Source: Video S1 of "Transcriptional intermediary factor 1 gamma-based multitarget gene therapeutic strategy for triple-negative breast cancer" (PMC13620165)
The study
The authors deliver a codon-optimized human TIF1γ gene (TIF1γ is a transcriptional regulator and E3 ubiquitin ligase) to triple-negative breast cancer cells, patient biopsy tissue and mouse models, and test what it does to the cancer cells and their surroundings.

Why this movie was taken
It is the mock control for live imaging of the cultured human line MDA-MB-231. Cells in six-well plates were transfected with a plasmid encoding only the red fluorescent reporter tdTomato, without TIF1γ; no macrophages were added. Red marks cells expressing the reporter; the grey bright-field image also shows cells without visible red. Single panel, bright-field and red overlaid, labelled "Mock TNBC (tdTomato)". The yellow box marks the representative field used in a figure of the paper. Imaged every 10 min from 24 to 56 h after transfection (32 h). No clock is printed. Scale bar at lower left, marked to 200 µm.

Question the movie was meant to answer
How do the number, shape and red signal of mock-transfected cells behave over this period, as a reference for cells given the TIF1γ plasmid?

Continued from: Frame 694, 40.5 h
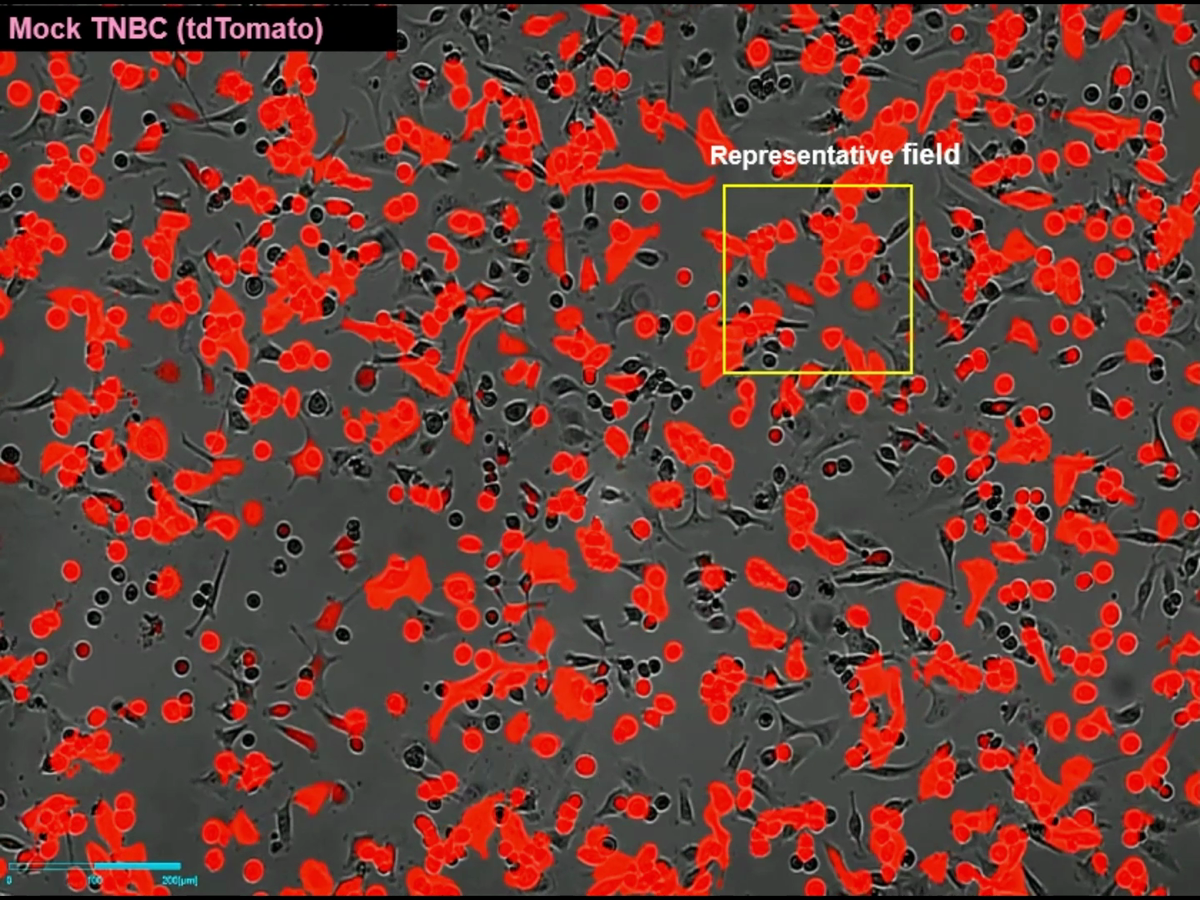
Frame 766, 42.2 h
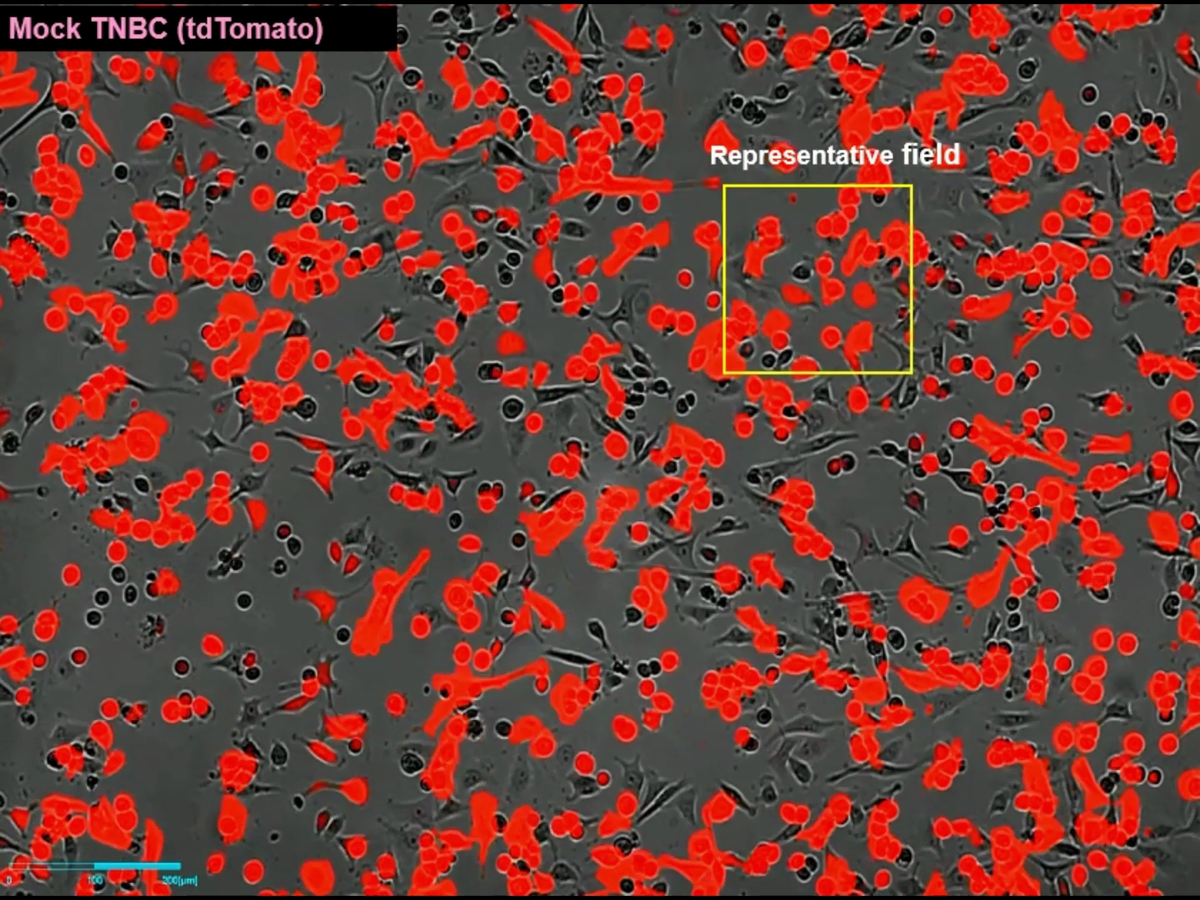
The tdTomato-positive population remains near steady state, while spread cells keep cycling between extension and retraction. Left of centre, the large polygon that earlier withdrew its tail narrows by about 41.3 h, then draws out into a bar roughly 130 µm long. This is probably renewed protrusion against adhesions that still hold the opposite end, so its earlier retraction was a step in crawling rather than decline. Beside it, the unlabelled pair formed at 40.2 h flattens into broad, thin cells by about 41.5 h, completing a normal division with re-spread daughters. Elsewhere a dim positive cell rounds and splits at 41.4-41.7 h, so expressing cells divide too.

The long cell beside the boxed field thins at its far end until only a faint tdTomato strand reaches the box. Its cytoplasm is probably draining toward the body while the tip stays anchored, which would dim the strand without reporter loss.

Right of centre, a flat positive polygon softens its corners by 41.6 h while carrying three round positive bodies on or within it. It stays flat, so this is contraction rather than mitotic entry.

The cell that lit up late and rounded at about 40 h is still round at 42.2 h, longer than ordinary mitosis. The unlabelled round cell left of centre also persists, still able to extend a thin sheet at 41.3 h.

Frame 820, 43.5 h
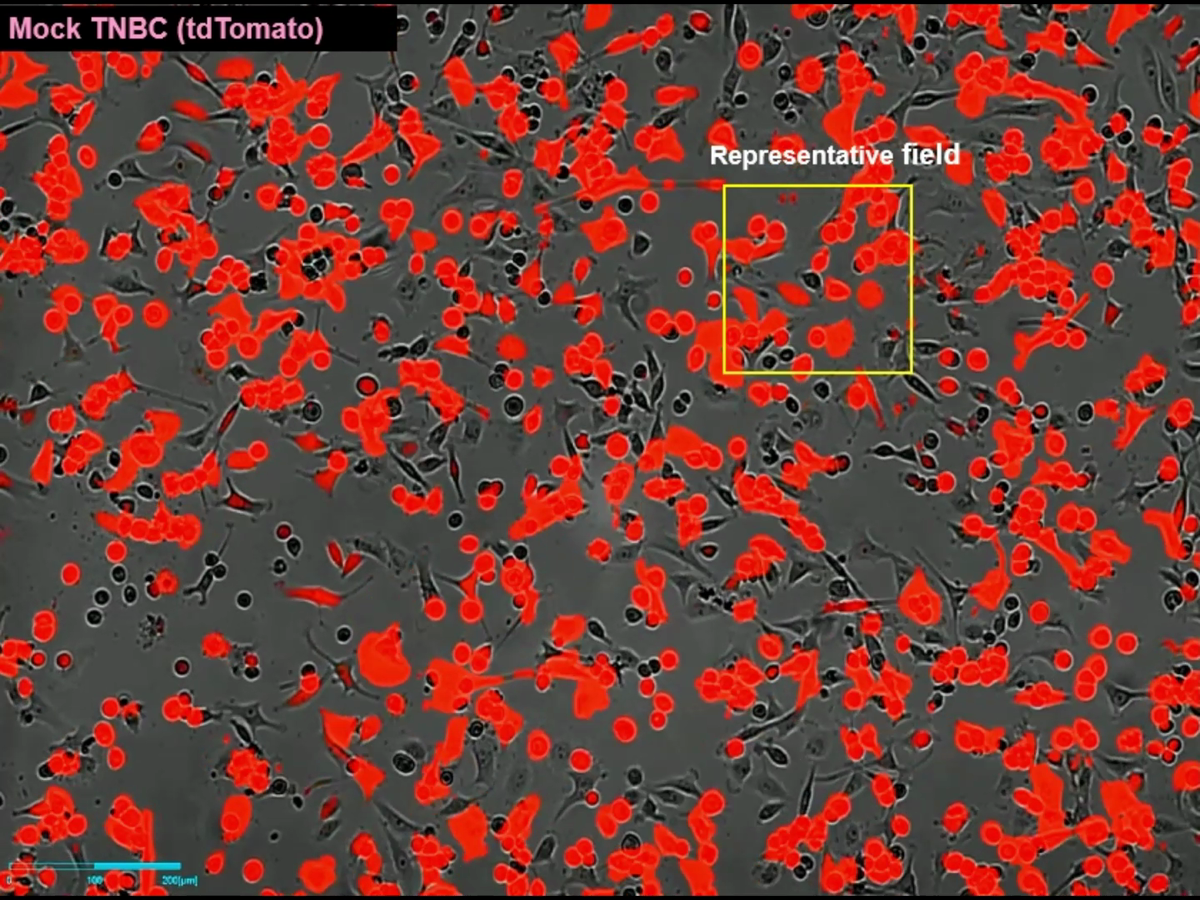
The tdTomato-positive population stays near steady state, with no clear net change in number, while one cell completes a crawling step in which front and rear move at different times. The large polygon left of centre, a bar about 130 µm long at 42.2 h, spreads at its lower end by 42.6-42.8 h while its opposite end thins to a tail. The tail is still out at 43.2 h and gone by 43.5 h, leaving a broad, rounded body. Slow spreading followed by fast retraction suggests actin-driven protrusion, then adhesions giving way under myosin tension.

Just below, a positive cell's process thins to a strand reaching a neighbour that has broadened. Contact or overlap is likelier than fusion, but saturation hides the border.

Right of centre, the flat positive polygon still carries its three round bodies and shifts its corners without dividing. Their shared position over hours suggests firm attachment to it, or possibly one cell lying inside another, which this overlay cannot separate. Beside the boxed field, the long cell's body shortens while its faint strand still reaches the box, consistent with a tip that remains anchored.

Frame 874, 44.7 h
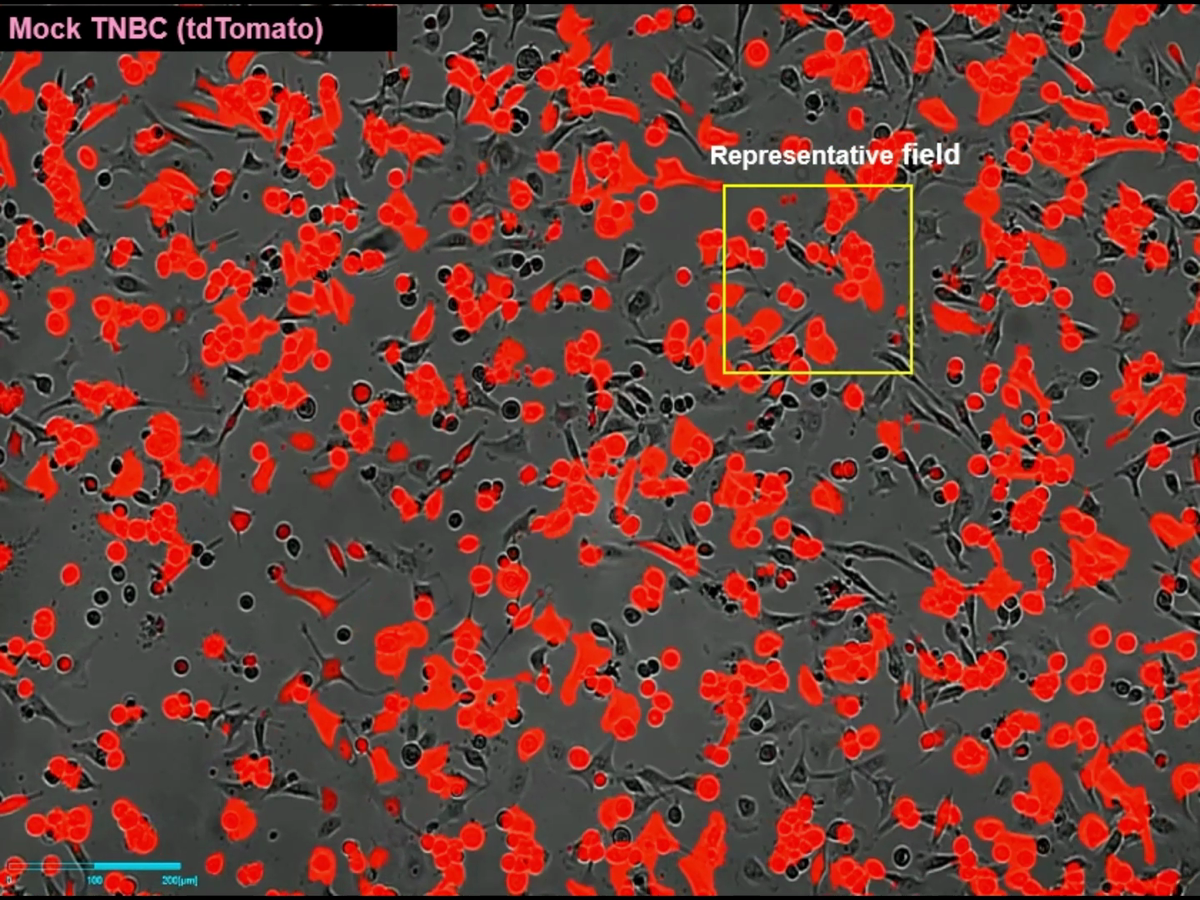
The tdTomato-positive population is still near steady state, and within the boxed field one of its members divides. A positive spindle near the box's centre pulls in its ends from about 44.0 h, is a smooth, bright-rimmed sphere at 44.2 h, shows a waist at 44.4 h and is a tight pair by 44.5 h. The intermediate waist makes mitotic rounding followed by cytokinesis clear and rules out a neighbour simply moving in. Both daughters remain bright, as expected if cytosolic tdTomato is shared; saturation would hide the halving. A brightly expressing mock cell can therefore still complete mitosis at a normal-looking pace.

Nearby, the rounded positive cell spreads upward and joins the upper patch by 43.9 h, probably through contact rather than fusion.

Left of centre, the large polygon repeats its crawling cycle: it narrows into a club with a trailing process around 44.1-44.5 h, then becomes compact by 44.7 h with the process gone. Repeated extension and release argue for sustained actomyosin activity, while the lumpy lower-left remains stay fixed in place.

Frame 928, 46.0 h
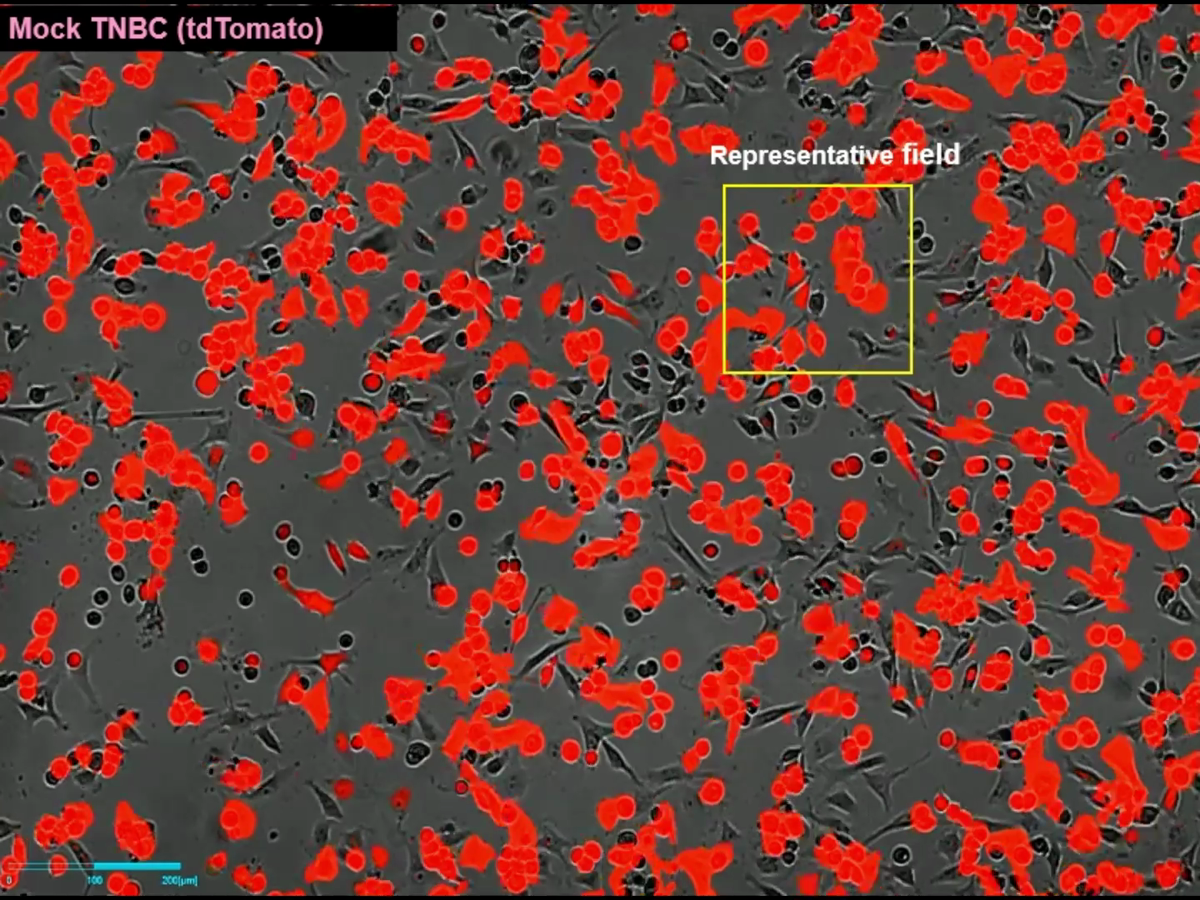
The tdTomato-positive population remains near steady state, with no clear net change in number, while spread cells keep switching between polygons and spindles. Below the boxed field, one positive polygon narrows from 45.4 h and is a spindle roughly 70 µm long by 45.6-45.8 h. A neighbouring pair of dim, parallel spindles draws together and is compact by 46.0 h, so these cells are not synchronized.

An unlabelled cell at the box's lower right goes from compact near 45.2 h to spread, with several processes, by 45.6 h. Protrusion therefore occurs with or without visible reporter, as expected if tdTomato is inert.

The new daughters in the box flatten against each other from about 45.0 h, with a bright seam between them at 45.1-45.4 h, and elongated positive cells lie there by 45.6 h. This is ordinary re-spreading within about an hour of cytokinesis, although crowding prevents secure tracing after that. A dimmer round pair below the box stays round throughout, so daughters do not all recover spreading equally if that pair is also a sister pair. Elsewhere an unlabelled sphere splits at about 45.5-45.7 h.

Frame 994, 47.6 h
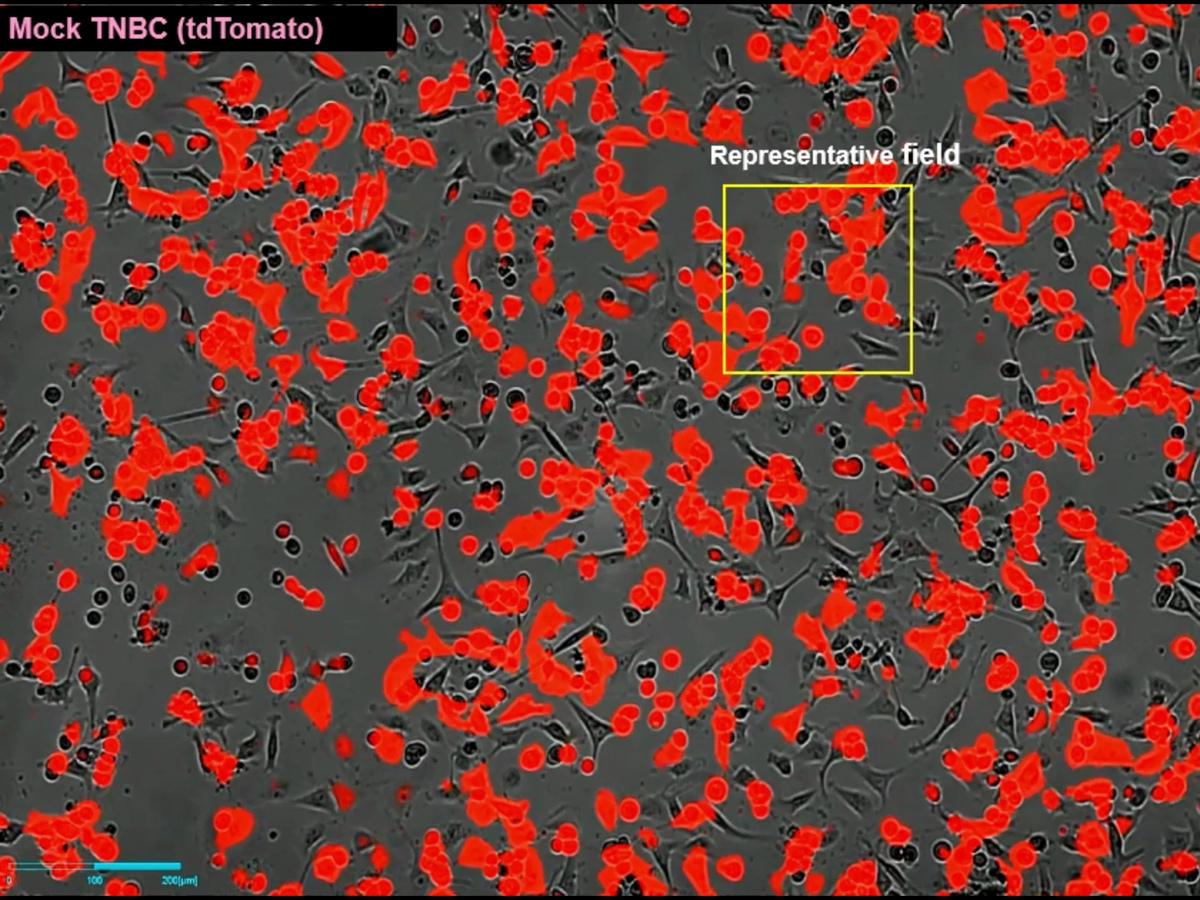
The tdTomato-positive population remains near steady state, while its cells keep crawling and the culture keeps dividing. Right of the boxed field, a dim positive sphere at 46.2 h is two joined bodies by 46.3-46.5 h, and inside the box an unlabelled cell rounds by 46.4 h and is a pair by 46.7 h. Both sequences fit mitosis.

Also right of the box, a broad positive polygon narrows between 46.8 and 47.1 h into a wedge with a trailing process, about 100 µm long at 47.3 h. By 47.6 h the process is gone. Rear adhesions probably let go under myosin tension while the front protruded.

Within the box, a positive leaf-shaped cell near the lower edge contracts in place to a round outline by 46.9 h and stays so. Unlike the dividing spheres it has no bright rim, so it is a flat disc that has withdrawn its corners rather than a mitotic cell.

In the lower centre, a loose arc of positive cells borders unlabelled ones. Its smaller neighbour, positive throughout at 47.0 h, darkens at the centre by 47.6 h; part of such a hole may be display dropout, so encirclement there is uncertain.

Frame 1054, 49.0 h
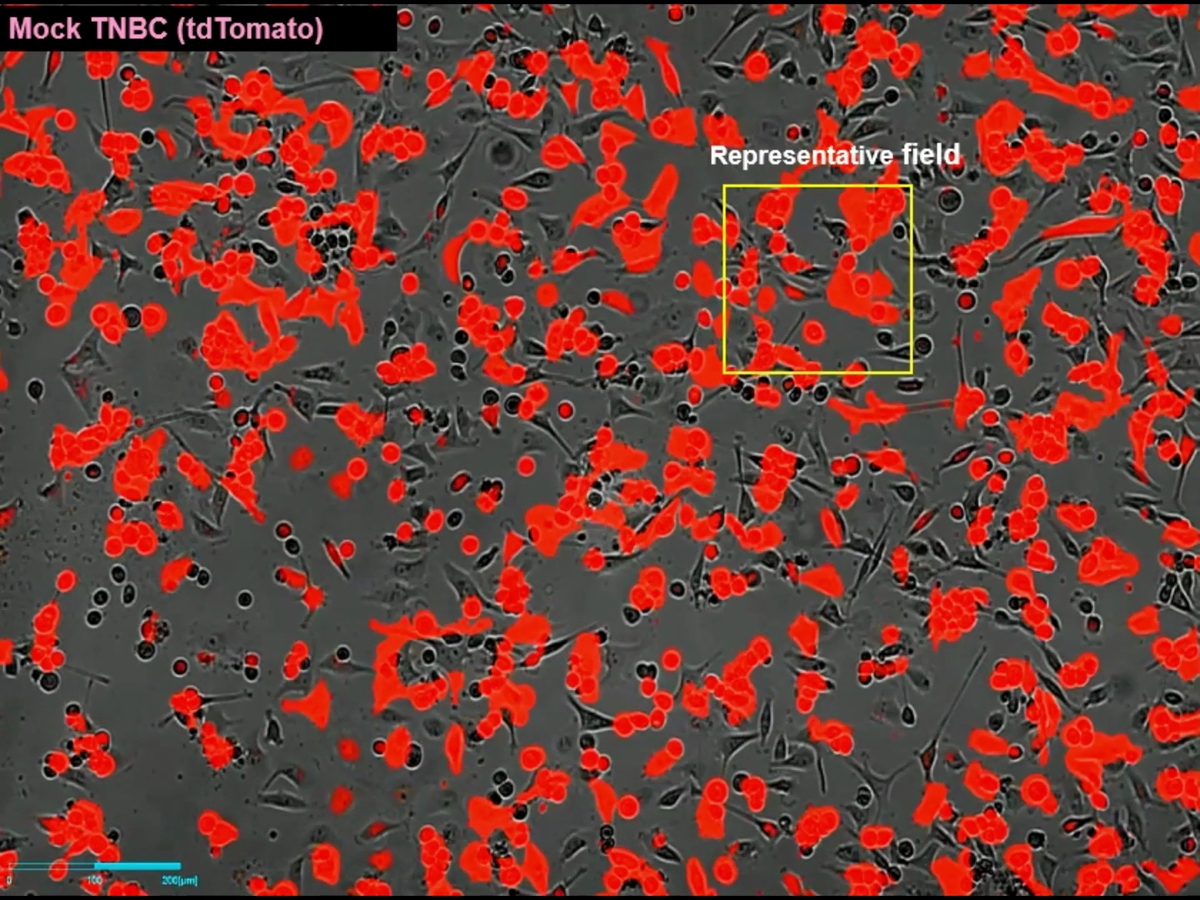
The tdTomato-positive population remains near steady state, with little net change in number, while two of its cells touch and part on a tether. Below the right side of the boxed field, a branched positive polygon and a ragged, rounded positive cell are separate until 48.2 h and touch by about 48.4 h. By 48.9 h they have pulled apart into a dumbbell of roughly 170 µm with only a thin, dim strand between. Two motile cells with a brief adhesion explain this; it is not one cell torn by competing fronts.

The disc near the box's lower edge has now stayed round for over two hours without daughters, but it is flat, with a visible central body, so it has lost its corners rather than stalled in mitosis. Above it, a positive cell flattens into a broad sheet.

In the upper left, a cluster of about ten round positive cells appears to lose tdTomato at its centre between 48.3 and 48.6 h, while its cell bodies remain there in bright field. Simultaneous loss by several intact cells is more likely dropout of the display inside a bright clump than reporter loss, and it makes positive cells look like a ring around unlabelled ones.

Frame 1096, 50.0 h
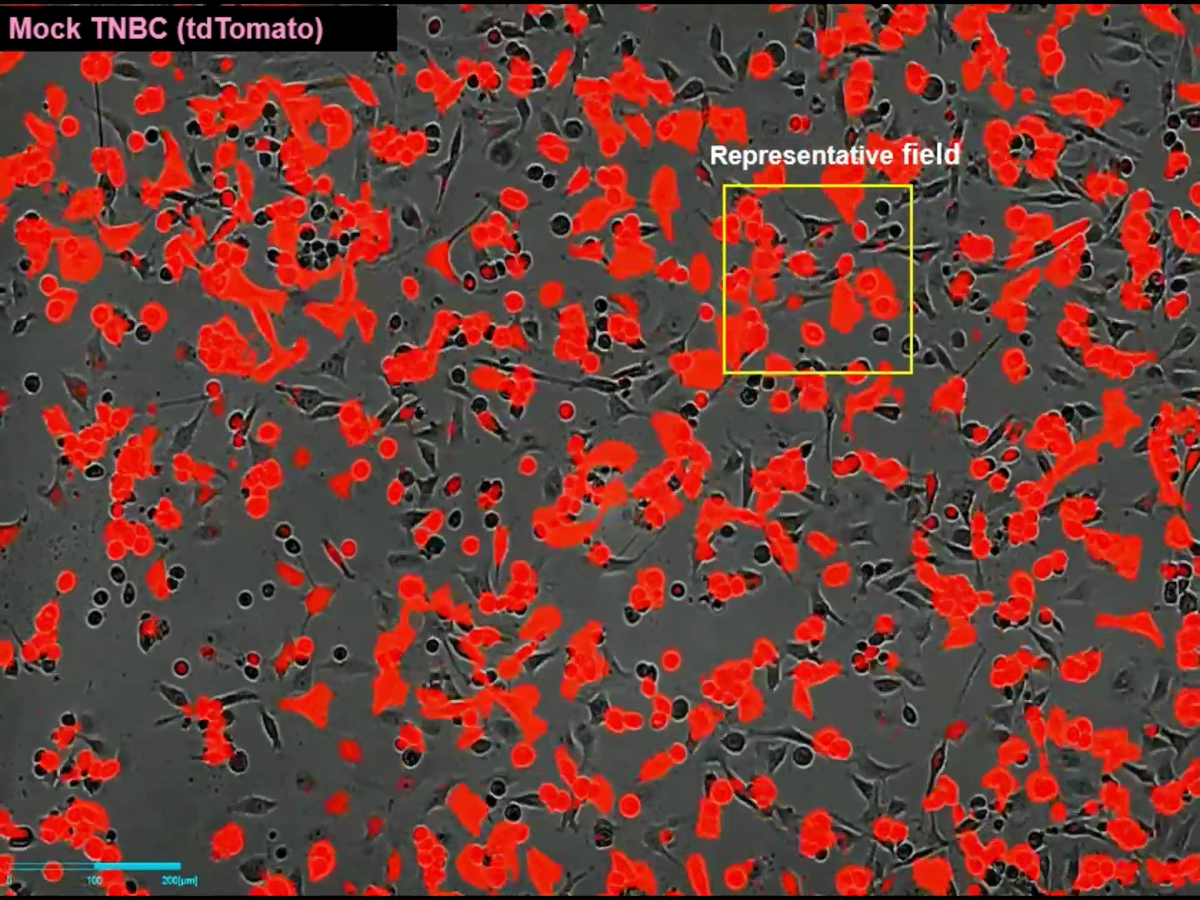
The tdTomato-positive population remains near steady state, with no clear net change in number, and one of its dim members divides. To the right of the boxed field, a weakly positive cell is still spread at 48.9 h, a bright-rimmed sphere at 49.0-49.2 h and two joined cells by 49.3 h; both are dim and stay together through 49.7 h. Rounding from a spread shape followed by an abrupt one-to-two step fits mitosis and cytokinesis sharing existing reporter, and the low signal avoids saturation.

The strand between the two touching cells below the box disappears by 49.3 h, and both persist as separate, bright, spread bodies, as expected when a tether between two cells breaks.

Within the box, the broad sheet narrows and parts from its rounded neighbour by 49.8-50.0 h, consistent with contraction and weak adhesion. The flat disc below is still round, now slightly oval, after more than three hours. In the upper left, the dark-centred cluster still looks like a ring, but its central round cells were positive before the display dropped out there, so neither unlabelled cells nor engulfment can be inferred.

